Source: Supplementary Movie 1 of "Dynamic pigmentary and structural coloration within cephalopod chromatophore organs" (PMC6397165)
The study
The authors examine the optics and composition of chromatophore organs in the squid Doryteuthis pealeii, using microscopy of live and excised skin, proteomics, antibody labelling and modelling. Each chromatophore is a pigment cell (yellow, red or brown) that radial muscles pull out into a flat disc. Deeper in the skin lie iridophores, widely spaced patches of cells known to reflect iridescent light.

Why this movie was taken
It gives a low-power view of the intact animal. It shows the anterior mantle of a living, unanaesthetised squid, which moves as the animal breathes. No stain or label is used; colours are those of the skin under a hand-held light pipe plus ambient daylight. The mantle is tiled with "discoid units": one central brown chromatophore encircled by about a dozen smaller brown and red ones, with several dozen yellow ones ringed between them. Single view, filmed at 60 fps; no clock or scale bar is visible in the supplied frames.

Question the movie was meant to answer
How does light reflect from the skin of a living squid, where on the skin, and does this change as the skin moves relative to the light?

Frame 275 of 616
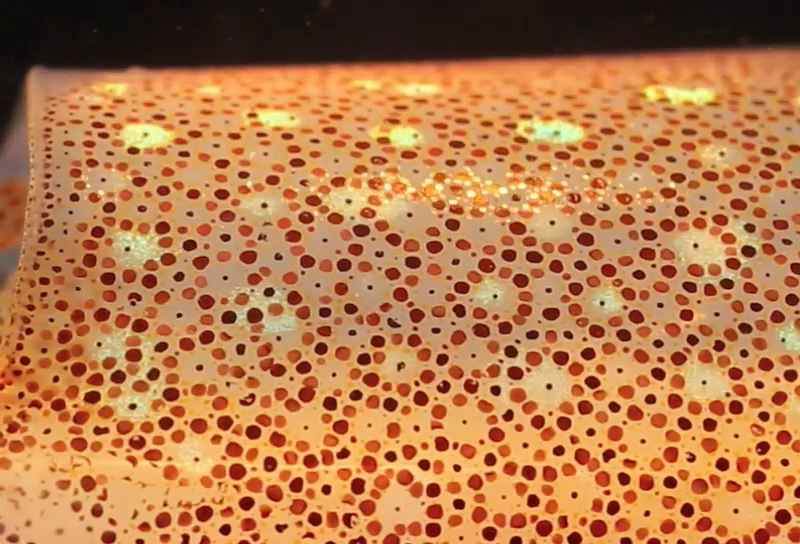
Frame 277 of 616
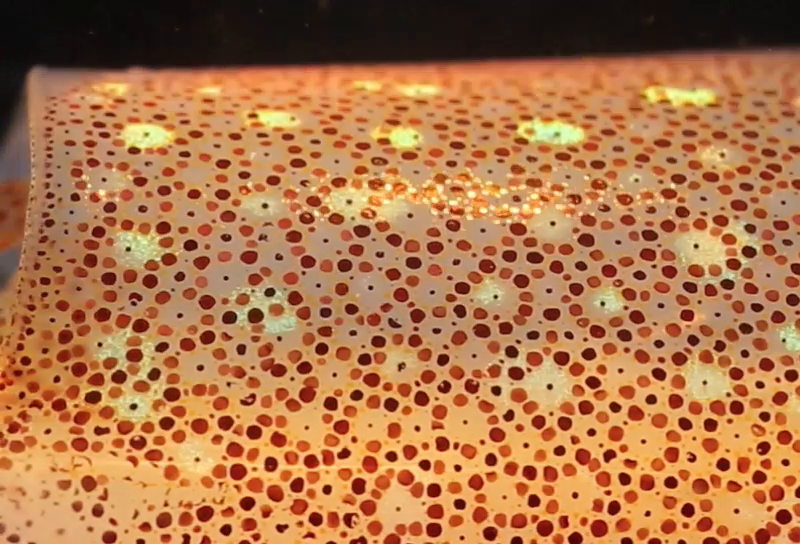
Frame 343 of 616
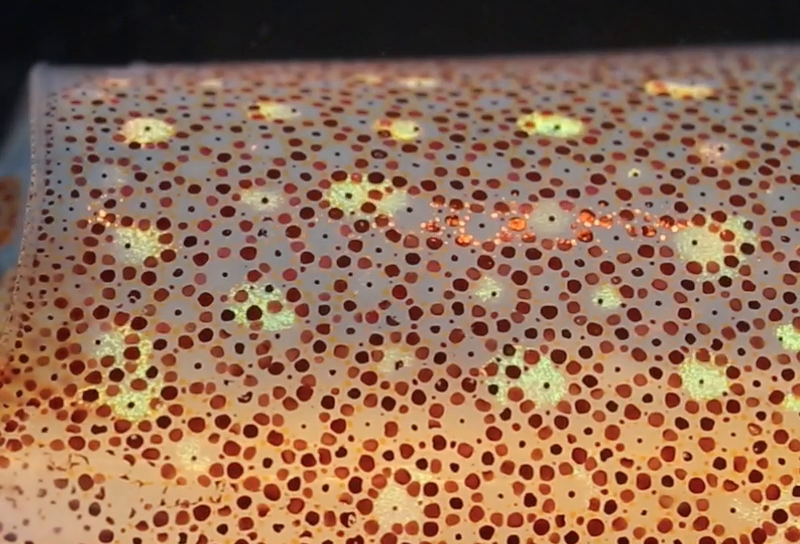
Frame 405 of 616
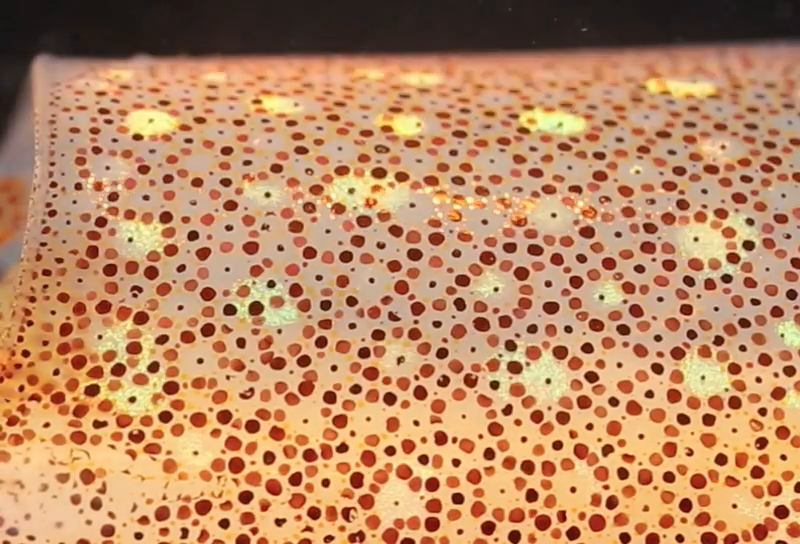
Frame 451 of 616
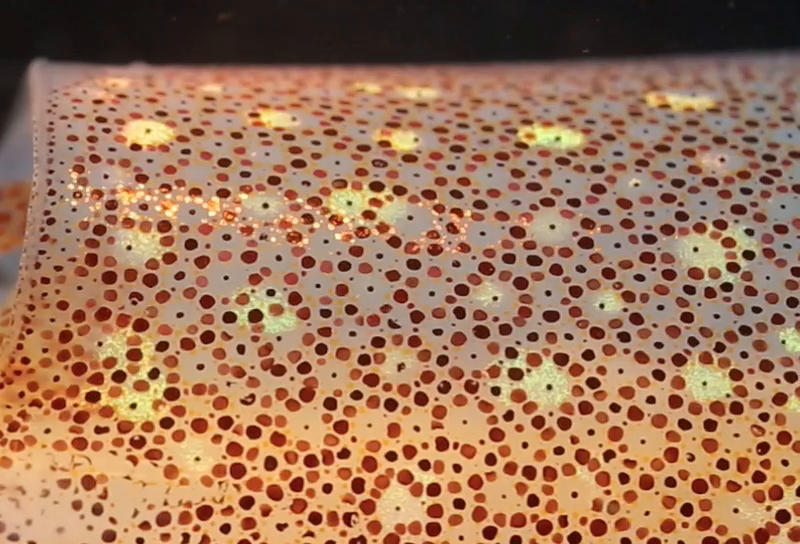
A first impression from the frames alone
Some sacs glow orange-red across much of the disc instead of showing a gold point. Seen: from about frame 326 to 391 the glints turn orange-red, and some fill much of a disc. At frames 405-424 many return to gold. Inference: surface gloss should keep the lamp's hue, so a disc-filling red return suggests light that passed through pigment, from a reflector within or beneath the sac. Much of the hue change follows lamp dimming, so reduced overexposure or a redder lamp fringe may contribute.

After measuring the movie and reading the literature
Dark squid pigment discs glint more orange
When a lamp sweeps a living squid, 29 of 31 red or brown pigment discs flashed a more orange light than the bright spots between them in the same video frames, but whether the pigment colours that flash is untested.

Two tests that would settle the cause, a colour spectrum of each cell type under a fixed lamp and a cross-polarised view, cannot be run on these videos. What follows is a measured contrast with an untested cause.

As the lamp moves over the squid, a band of flashes crosses the mantle. The first reader saw discs glowing orange-red around frames 326-391 and suggested light that had passed through pigment. Enlarged frames do show orange light spread over many red and brown discs, while the spots between stay pale gold or pinkish.

I stabilised the skin, subtracted each disc's unlit colour and used unsaturated pixels. Of 31 lit discs, 29 added more orange light than off-disc glints in the same frames, and 25 of 25 did so at frames 326-391. The gap held at equal red brightness, and the lamp had become less red, not redder. The same test agreed at frames 441-569 but failed at 11-99 and 141-197, where it held in 6 of 16 and 4 of 6 frames.

The claimed change over time is unsettled. Pooled disc colour is flat, and disc-filling light is about as common before the window and commoner after it. Paired by disc, 8 of 8 were redder at 326-391 than at 405-425, but 8 of 12 with another baseline. Fewer off-disc glints and less clipping explain much of the redder look of the band.

Supplementary Movie 2 supports the contrast for brown discs only: 5 of 5 brown regions returned light redder than bare mantle, against 0 of 7 yellow regions. Red regions split, 2 of 4.

Pigment colouring part of the return is my leading account, at about even odds. An orange interference film, or gloss over a dark body with imperfect subtraction, remain open. Hue did not significantly follow body darkness, and the paper's Fig. 5 puts reflectin outside the sac and over its surface, with sheath on both faces, so the reflector's depth is unknown.

The source paper already reports reflections from all three colours with yellow the most varied, shows copper flecks on brown discs, and proposes granule-filtered light reflecting upward. It measures one yellow cell and assigns the orange band to yellow cells. What is left is the count by cell type, a modest addition.

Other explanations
1. Orange interference film on these cells: about 20%. For: the paper models sheath interference; Movie 2 yellow cells show many hues. Against: 5 of 5 brown regions stay red-orange under the lamp that turns yellow cells green. May coexist with filtering.
2. Surface gloss over a dark body, with chroma blur or imperfect body subtraction: about 20%. For: discs are about 10 px wide in compressed video; excess test failed in two windows; two red regions in Movie 2 near or above mantle hue. Against: matched-brightness gap; large brown discs in Movie 2. The gloss control with point glints on unlit discs was inconclusive: 10 cells, G/R 0.28-0.72 plus one outlier.
3. Clipping: about 5% for the disc/off-disc contrast, since unsaturated pixels differ. For the apparent orange-to-gold change, clipping plus fewer off-disc glints is about 65% likely to be the main cause (rho 0.73); against it, 8 of 8 or 8 of 12 discs were redder at matched unsaturated brightness.
4. Redder lamp: about 5%. Against: mantle G/R rose from 0.54 at 271-309 to 0.65 at 326-391, so the light became less red.

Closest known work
Nearest and only paper opened: PMC6397165 (source). Same: chromatophores of all three colours reflect, yellow with the widest hue range, and pigment-filtered reflection is proposed. Different: in the parts read it measures one yellow cell and does not compare red/brown glints with their neighbours. Left as new: a count, 29 of 31 red/brown discs more orange than off-disc glints in the same frames, repeated for brown in Movie 2. PMC4021644 (not opened, abstract opening only): pigment and structural elements together in Phelsuma lizards. PMC9798961 (not opened, abstract opening only): states that cephalopod chromatophores overlie separate reflecting cells; the paper is about an elastomer. Eight searches found no measurement of glint hue by chromatophore colour; they cover open PubMed Central titles and abstracts only.

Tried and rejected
Redder lamp at 326-391: rejected. Disc-filling glow special to 326-391: rejected. Reddening confined to 326-391: not settled; pooled flat, paired 8 of 8 or 8 of 12 by baseline. Hue following body darkness: not significant. Point glints as gloss control: looked positive (240 points), but only 10 cells with scattered values survived a depth requirement. Excess-light test at 11-99 and 141-197: failed. Claim for all red cells: dropped after 2 of 4 red regions in Movie 2 disagreed.

